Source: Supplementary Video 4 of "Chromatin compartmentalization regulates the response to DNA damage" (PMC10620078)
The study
The authors use human DIvA cells (U2OS-derived), in which adding hydroxytamoxifen (OHT) makes the AsiSI enzyme cut the genome at known sites, to study how chromosomes are organised in the nucleus after DNA double-strand breaks.

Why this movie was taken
It is one of several live examples of repair foci in 53BP1-GFP DIvA cells. 53BP1-GFP (shown in white/grey) marks repair foci, where this protein gathers on damaged chromatin. It is a single-panel 3D rendering of a small cropped volume inside one nucleus, by super-resolution random illumination microscopy (RIM), corrected for drift and bleaching. Axes are in µm. 60 frames, 40 s apart, for about 40 min; no clock is printed, and the time since break induction is not given for this movie.

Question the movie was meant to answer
How do the position, shape and number of 53BP1 foci behave over time, and how do neighbouring foci behave relative to each other?

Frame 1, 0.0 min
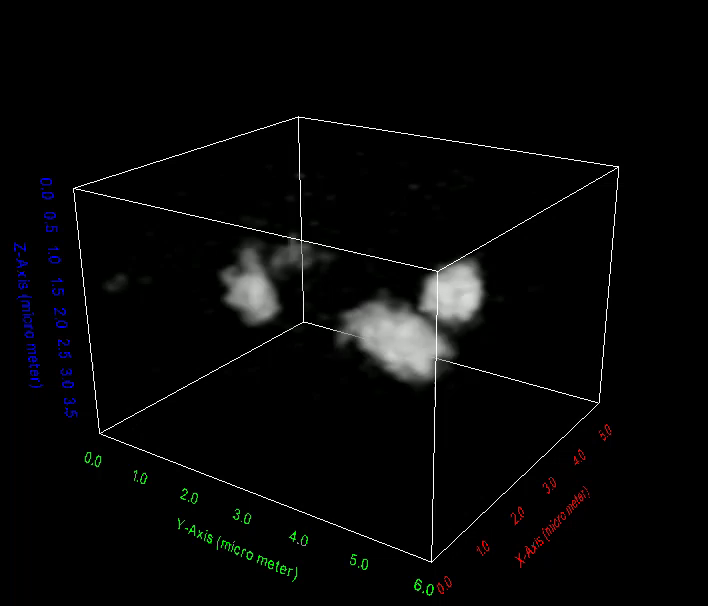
Chromatin around DNA double-strand breaks in this nucleus has already collected 53BP1 into repair foci, so the damage response is under way when filming starts. From other work, the kinase ATM marks broken chromatin with γH2AX over about a megabase, MDC1 and the ubiquitin ligases RNF8 and RNF168 follow, and 53BP1 binds the resulting H2A ubiquitin together with H4K20 methylation. 53BP1 then self-associates, restrains DNA-end resection and helps build a compartment with some condensate-like properties. OHT drives AsiSI to cut many known sites, and damaged domains can cluster, so one focus may hold more than one break.

Here 53BP1 forms three prominent foci: a large, elongated one roughly 2 µm long, a compact, rounder neighbour about 1 µm across, and a smaller irregular focus farther away with a projection. Near that third focus lies a weak, ragged patch, perhaps a focus assembling or dissolving, or less densely loaded chromatin. The large focus's lobed outline could reflect several damaged domains already joined, or one extended domain. It appears to lie almost against its rounder neighbour, but a single viewing angle cannot establish contact. The movie will test whether such foci stay separate, move, reshape, fuse or split.

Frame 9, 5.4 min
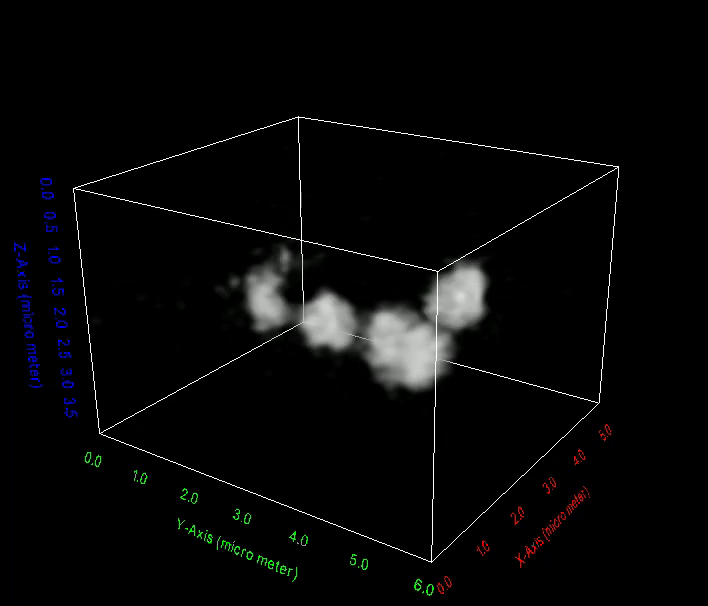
A fourth 53BP1 focus appears in the gap between the small irregular focus and the large one. It starts as an isolated speck at 3.4 min and is roughly 1 µm across by 5.4 min, matching the older round focus in about two minutes. Because the speck begins detached, it does not look like a piece split from a neighbour. Probably 53BP1 is loading onto a newly cut or re-cut domain, with self-association speeding the build-up once chromatin is marked. However, an existing focus drifting into this cropped volume through one of its faces would also seem to grow, and one viewpoint cannot exclude that.

The large focus changes its lobed outline from frame to frame and ends somewhat more compact, while it and its round neighbour remain distinguishable despite repeatedly seeming to touch. So proximity has not yet led to fusion. The irregular focus narrows and bends, and the weak patch beside it has mostly faded, which favours dissolution or drift over assembly there. Faint 53BP1 signal now lies on both sides of the newcomer, possibly early contacts.

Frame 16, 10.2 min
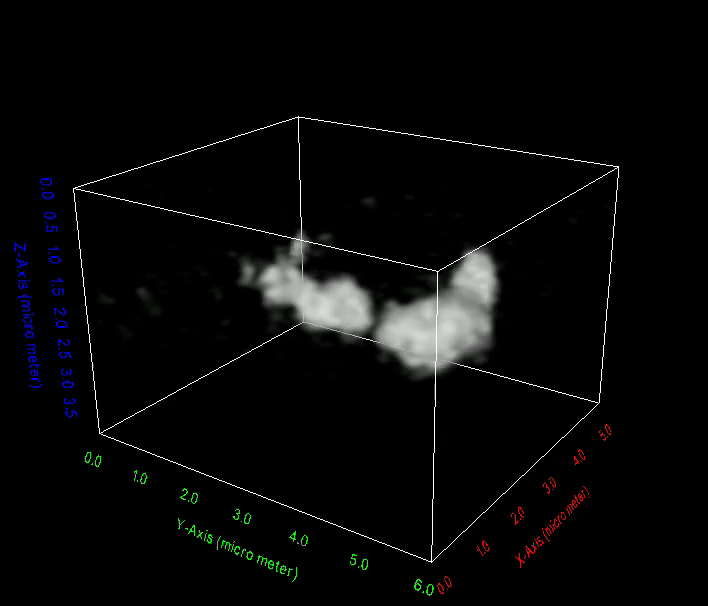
The 53BP1 foci are pairing up. The large focus and its round neighbour touch intermittently, with a thin gap between them at 8.1-8.8 min. By 9.5 min they share a broad zone of 53BP1 signal that persists at 10.2 min, while the neighbour stretches along the junction and its separate outline shrinks by about 40%. The newcomer is a lasting focus: its outline grows by roughly 40% and it elongates toward the irregular focus. That focus dims around 8 min, then partly recovers as the two become continuous. The faint signal noted earlier on this side has therefore grown into a bridge, whereas a narrow gap toward the large focus remains.

Beside the irregular focus, where the weak patch had nearly faded, 53BP1 condenses into a small bright spot from 8.1 min. The patch was therefore not simply lost; chromatin there probably stayed marked and loads 53BP1 again.

Probably, chromatin motion brings damaged domains together and 53BP1 self-association helps hold them; in other work, ATM promotes such clustering. Both pairs keep a waist, so this is joining without full rounding, as expected if tethered chromatin resists droplet-like relaxation. Overlap along the line of sight could still exaggerate either junction.

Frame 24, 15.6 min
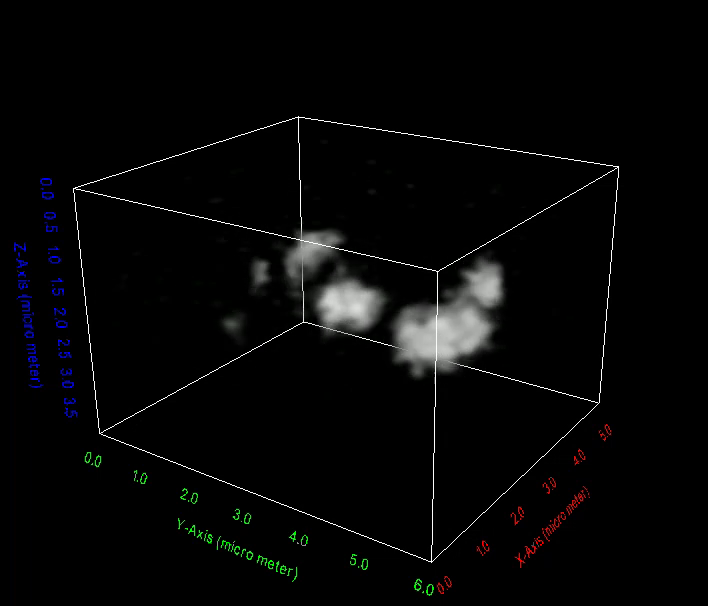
Both pairings loosen, so these 53BP1 contacts are reversible rather than committed fusions; the junctions in my last note did not hold. The round focus draws back from the large one to a narrow neck or thin gap by 12.9 min, loses roughly a third of its outline, and keeps only a faint link at 15.6 min. Such touch-and-release suits two chromatin domains jostling on their own tethers, with 53BP1 self-association too weak to merge them.

The irregular focus loses 53BP1 and breaks into dim strands and specks from about 11.5 min. Its bridge to the newcomer thins, and a clear gap separates them by 14.2-15.6 min. The loss is lopsided: the old bulk empties almost completely, while signal gathers at the end where the weak patch and bright spot lay. By 15.6 min a curved body occupies that end, about 0.5 µm from the former bulk, with a detached fragment nearby. Probably 53BP1 is unloading from one part of a damaged domain and loading on another, or the chromatin itself is moving there; two neighbouring domains with opposite fates would look alike.

The newcomer becomes compact again but also contracts by about a third, as does the large focus by about 30%. Part of the dimming is therefore shared by the volume, from depth or bleaching correction, although the irregular focus loses far more than its neighbours.

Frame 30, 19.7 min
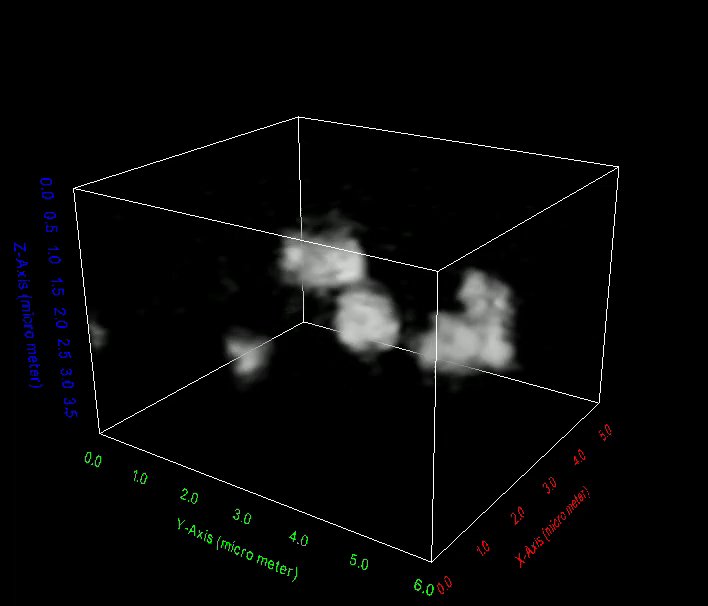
A bright 53BP1 focus builds from the curved remnant, but not where the irregular focus used to be. 53BP1 fills the remnant from 16.3 min and makes a compact body larger than the old focus by 17.6-18.3 min. It lies about 0.5 µm from the former bulk, at the site of the weak patch, while the old site stays almost empty. I keep calling it the irregular focus because dim strands linked the two sites, yet it may be a neighbouring domain that loaded 53BP1 as the first one lost it. Reversible loading, refolding of one extended domain and movement into the volume also remain possible. This body then meets the newcomer, and by 19.0 min they share a narrow junction, still with a waist at 19.7 min, probably because tethering keeps these domains close enough to meet.

The round focus spreads, becomes forked and ring-like, and broadens its junction with the large focus from 18.3 min. The two now form a lobed, angular body, more extensive joining than in the last few minutes but not a rounded merger.

Farther out, a faint speck grows into a small focus by 17.6 min and persists with fluctuating size. The patch at the volume's edge at 19.7 min appears as all foci shift the same way, so it probably entered by nuclear motion or residual drift.

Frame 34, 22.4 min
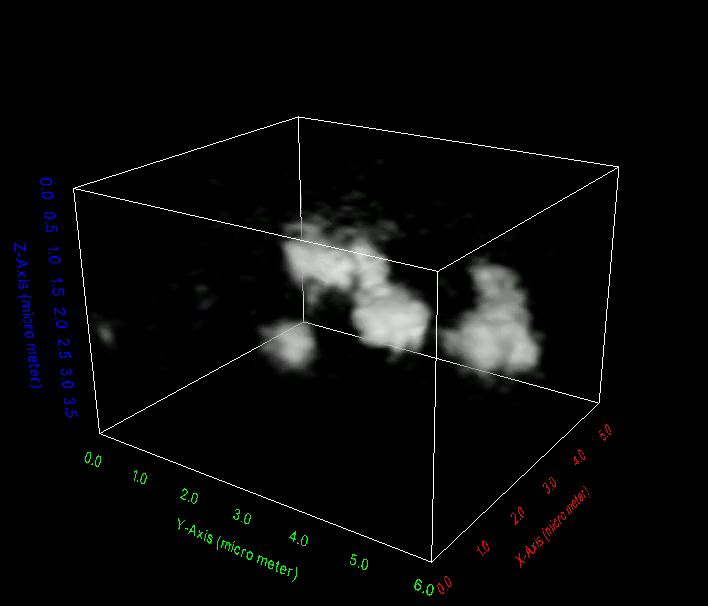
The newcomer and the irregular focus hold and strengthen their contact, the longest-lasting junction this pair has made. A narrow neck of 53BP1 persists through 21.7 min, then thickens by 22.4 min as the irregular focus extends an arm into the newcomer. Together their outline grows by about 30%, so both probably load more 53BP1 or move into fuller view. Each body keeps its own outline, with the newcomer still compact, so the domains probably adhere through 53BP1 while their chromatin tethers resist full merging. The speckles above the irregular focus are probably mostly background, which rises there.

The round focus stays joined to the large one across a broad zone, changing from forked to hooked to a blunt stalk, so this joint body keeps remodelling without rounding up. A gap still separates it from the newcomer, despite faint signal reaching between them at 21.0 min.

The small outlying focus becomes more compact and nearly doubles its outline. All foci shift together, but it moves farther, closing on the newcomer by roughly 0.3-0.4 µm in this view, which shared drift cannot explain. Confined chromatin motion probably carries it; directed clustering is unproven.

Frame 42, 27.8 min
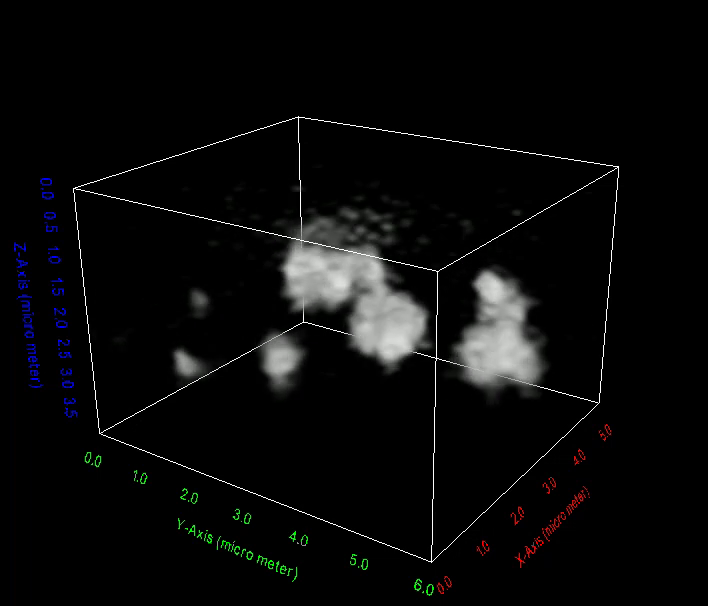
The longest-lived pair of 53BP1 foci stays joined, but its contact strengthens and weakens without becoming a full merger. The junction between the newcomer and the irregular focus broadens through 24.4-25.1 min, then narrows to a neck by 27.8 min as the newcomer rounds up again. Both bodies stay bright and full-sized, so the neck probably thins because the tethered domains pull apart slightly, rather than because 53BP1 is unloading.

The round focus behaves similarly: from 23.1 min its blunt stalk resolves into a compact knob on a narrower waist, still attached to the large focus. It has kept a separate identity despite minutes of broad contact.

The small outlying focus elongates and, instead of closing further, gives back roughly 0.2 µm of its approach to the newcomer. This back-and-forth suits confined chromatin motion and argues against directed clustering there. Beyond it, one faint speck condenses around 25-26 min and persists with fluctuations, while another brightens between 27.1 and 27.8 min. These may be new loading sites or foci entering the volume; their persistence is untested.

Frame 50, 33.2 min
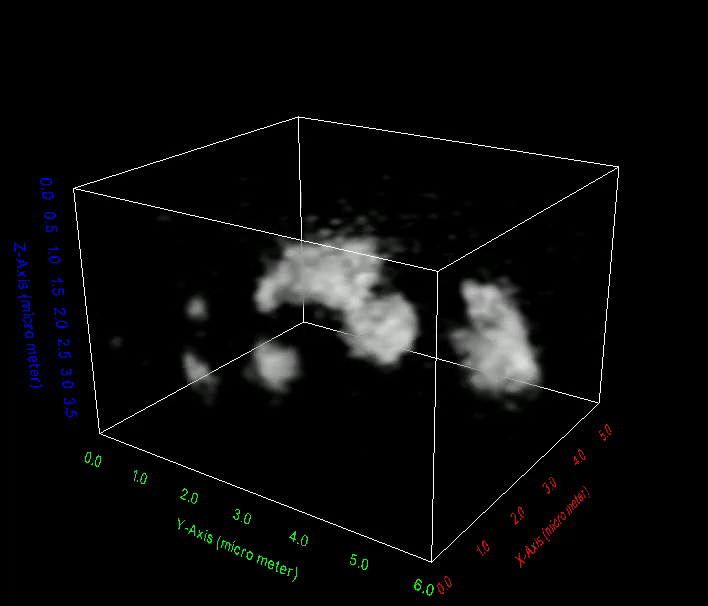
The two joined pairs of 53BP1 foci keep remodelling while staying in contact. The newcomer and the irregular focus swing between broader and narrower junctions, narrow at 29.2-30.5 min and broad again at 31.2 min. At 31.9 min dark slits cut the newcomer, the large focus and this junction into layers at once, then vanish 40 s later; such a shared one-frame change is motion or reconstruction error, not splitting. The newcomer still ends as a distinct, rounded body, so about 14 minutes of nearly continuous contact have not visibly merged the two.

The irregular focus now sends out an arm on the side away from the newcomer. It is absent at 31.2 min, visible at 32.5 min and brighter at 33.2 min. Probably marked chromatin is unfolding outward, or 53BP1 is loading onto an adjoining stretch; a small separate focus docking there could look similar. The arm points toward the small outlying focus, but a gap remains.

The round focus narrows to a spike at 30.5 min, then broadens until it and the large focus form one elongated body with little waist at 33.2 min. This is their fullest joining recently, though overlap along the view could hide a boundary.

Both outer specks persist with fluctuating signal, which favours real small foci over noise.

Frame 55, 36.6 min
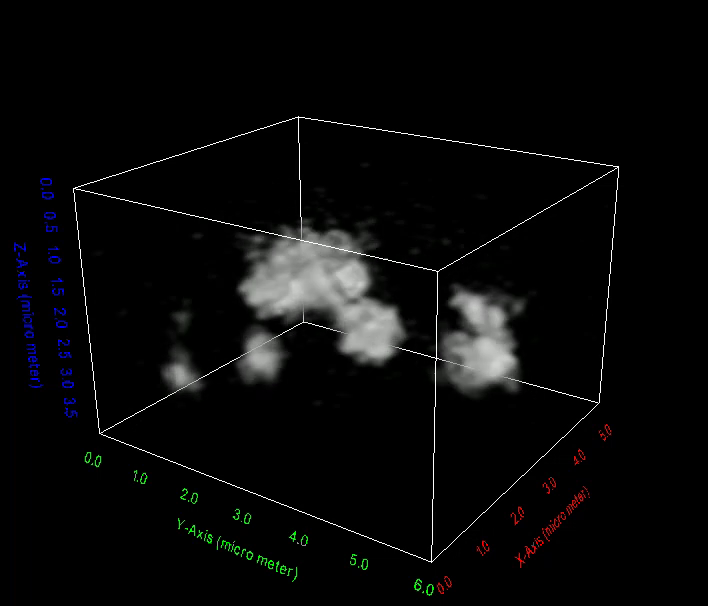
The joined 53BP1 foci regain their separate outlines, so the fullest contact so far was again reversible. The round focus and the large one, nearly a single body at 33.2 min, develop a notch by 33.9 min and a clear neck by 34.6 min that persists to 36.6 min. The round focus becomes ragged and knobbed, and the large one stays compact but shrinks, so this pair's outline falls by roughly a quarter. Two tethered domains probably kept their identity within that body, although a change in overlap along the view could also expose the boundary.

The newcomer and the irregular focus cycle the opposite way: their junction is narrow at 33.9 min, broadest at 35.3-35.9 min, then narrow again at 36.6 min as the newcomer rounds up, about a fifth smaller.

The irregular focus's new arm no longer stands out, because 53BP1 signal fills in around it and the focus broadens by about 17%. Growth here beside shrinkage there argues against uniform bleaching. This suits a domain folding back or loading more 53BP1, but a docked focus being absorbed remains possible.

The small outlying focus stays separate. Of the outer specks, the lower one persists and is largest at 34.6 min, while the upper one flickers.

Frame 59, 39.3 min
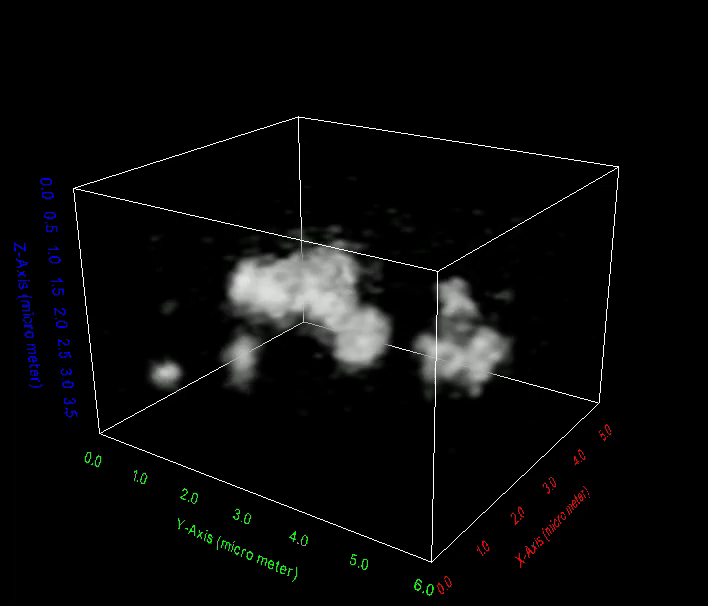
The 53BP1 foci near the end of the movie still remodelling, with neither joined pair having settled into one rounded body. The newcomer broadens its junction with the irregular focus at 37.3 and 38.6 min, even becoming angular, then regains a compact outline by 39.3 min, though about a fifth smaller than at 36.6 min. The irregular focus stretches away from it into a longer body with a bright far end, perhaps by unfolding of marked chromatin or redistribution of 53BP1.

The large focus loses the compactness it had at 36.6 min. It becomes ragged by 38.0 min, then spreads into several lobes, while the round focus shrinks to a knob linked by dim signal at 39.3 min. One lobe reaches toward the newcomer, but a gap remains.

The lower outer speck breaks into faint fragments at 38.6 min and is compact again 40 s later, so its weak 53BP1 assembly probably fluctuates, although low signal could contribute.

Over 40 minutes, neighbouring foci repeatedly touched, joined and partly separated. This fits sticky but tethered domains better than simple liquid coalescence, but neither tethering nor what makes them stick was observed. In other work 53BP1 foci both fuse and divide like droplets, and ordinary imaging often cannot tell clustering from true fusion (PMC9602295).

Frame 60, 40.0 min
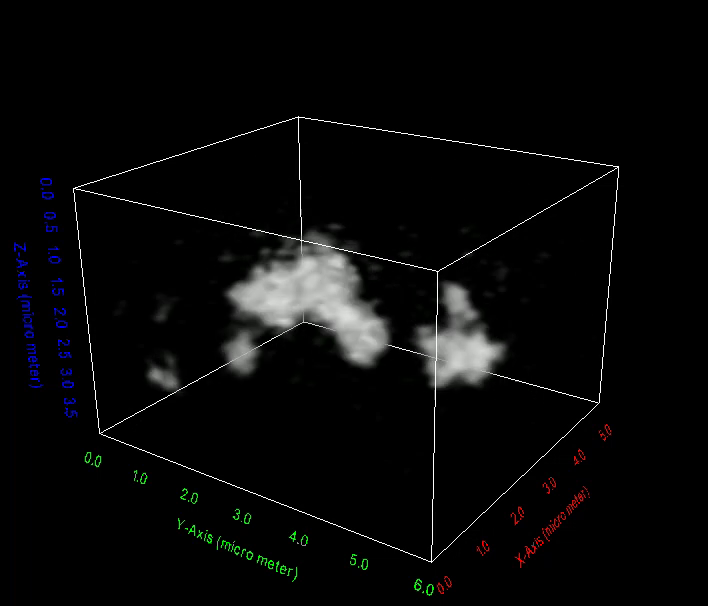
The 53BP1 foci finish with the same contacts, but reshape again within 40 s. The large focus refills the dim areas between its lobes and becomes one compact, angular body, so its spread at 39.3 min was a brief change of shape rather than the start of splitting. The round focus remains a slim knob joined to it by a narrow neck.

The newcomer narrows and draws out toward the irregular focus, so their junction, though no wider than before, is now nearly as broad as the newcomer's body. The newcomer has about half the outline it had at 27.8 min, while the irregular focus remains larger than it was then. Probably the newcomer's domain is shedding 53BP1, or part of it now lies within the joint body. The irregular focus loses its bright far end and tapers there, which weakens my suggestion of lasting unfolding or 53BP1 redistribution. Small chromatin movements and 53BP1 exchange, which can be rapid in irregular foci in other work (PMC12461648), probably alter these outlines, though reconstruction noise may add fine texture.

The small outlying focus shortens and stays separate, about as far from the newcomer as at 19.7 min. The lower outer speck dims and breaks up, as it did before recovering at 39.3 min, so this need not mean loss.

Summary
Double-strand breaks make the surrounding chromatin a platform for 53BP1. From other work, ATM signalling and histone ubiquitination recruit 53BP1, which then self-associates. Foci are present from the start here: a large one, a round neighbour and a smaller irregular one at 0.0 min. A newcomer reaches nearly 1 µm between 3.4 and 5.4 min, by local loading or entry into the volume. The large and round foci join by 9.5 min, loosen by 12.9 min, rejoin broadly from 18.3 min and regain a neck by 34.6 min. The irregular focus bridges to the newcomer around 10 min and breaks into dim fragments by 15.6 min. A larger body then builds about 0.5 µm away, where a weak patch had lain, and joins the newcomer from 19.0 min. That junction widens and narrows until 40.0 min, while the newcomer loses about half its outline after 27.8 min. A small outlying focus forms by 17.6 min and stays separate, while weaker specks fluctuate. Chromatin motion probably brings domains together, 53BP1 may help hold them, and tethering would resist full merging.

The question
The movie answers partly. Foci shift together by about 1 µm over the first 25 min and partly back later, probably by nuclear motion or residual drift, but also move relative to one another: the outlying focus approaches the newcomer by 0.3-0.4 µm by 22.4 min, then withdraws to its earlier distance by 40.0 min. Shapes change within 40 s (39.3 to 40.0 min). Three prominent foci become five recognisable bodies, two of them joined pairs, plus weak specks; the irregular focus sheds short-lived fragments around 13-16 min, but no focus clearly splits into two lasting ones. Neighbours repeatedly touch, join and partly separate (9.5, 15.6, 22.4, 33.2 and 36.6 min), without settling into rounded bodies. The slits at 31.9 min cross several foci for one frame and are not a split. One viewpoint, a cropped volume and one nucleus leave true contact, the origin of new foci and general behaviour uncertain.

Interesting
First, 53BP1 leaves the irregular focus's original bulk while the adjoining patch grows into a larger body (10.8-18.3 min). One extended domain might change which part holds 53BP1, or two neighbouring domains might load and unload in turn. Confidence is high for the change of site, low for the cause; the other foci also shrink by about 30% by 15.6 min, so part of the dimming may be shared. Co-imaging 53BP1 with a γH2AX or H2A-ubiquitin reporter in the whole nucleus would test it.

Second, from 33.2 to 36.6 min the large-round pair's outline falls by roughly a quarter and the newcomer's by a fifth, while the irregular focus grows. Opposite trends argue against uniform bleaching and might reflect competition for 53BP1 or local repair. Confidence is low for the cause, because projected area is not total 53BP1; volume-integrated intensity and photoactivated 53BP1 could test this.

Third, waists reappear after broad contact (27.8 and 36.6 min), suggesting that joined domains keep separate identities. Confidence is moderate, since overlap could mislead. Labelling two AsiSI-cut loci would show whether their chromatin mixes; 53BP1 oligomerisation mutants and ATM inhibition would test what holds the contact.

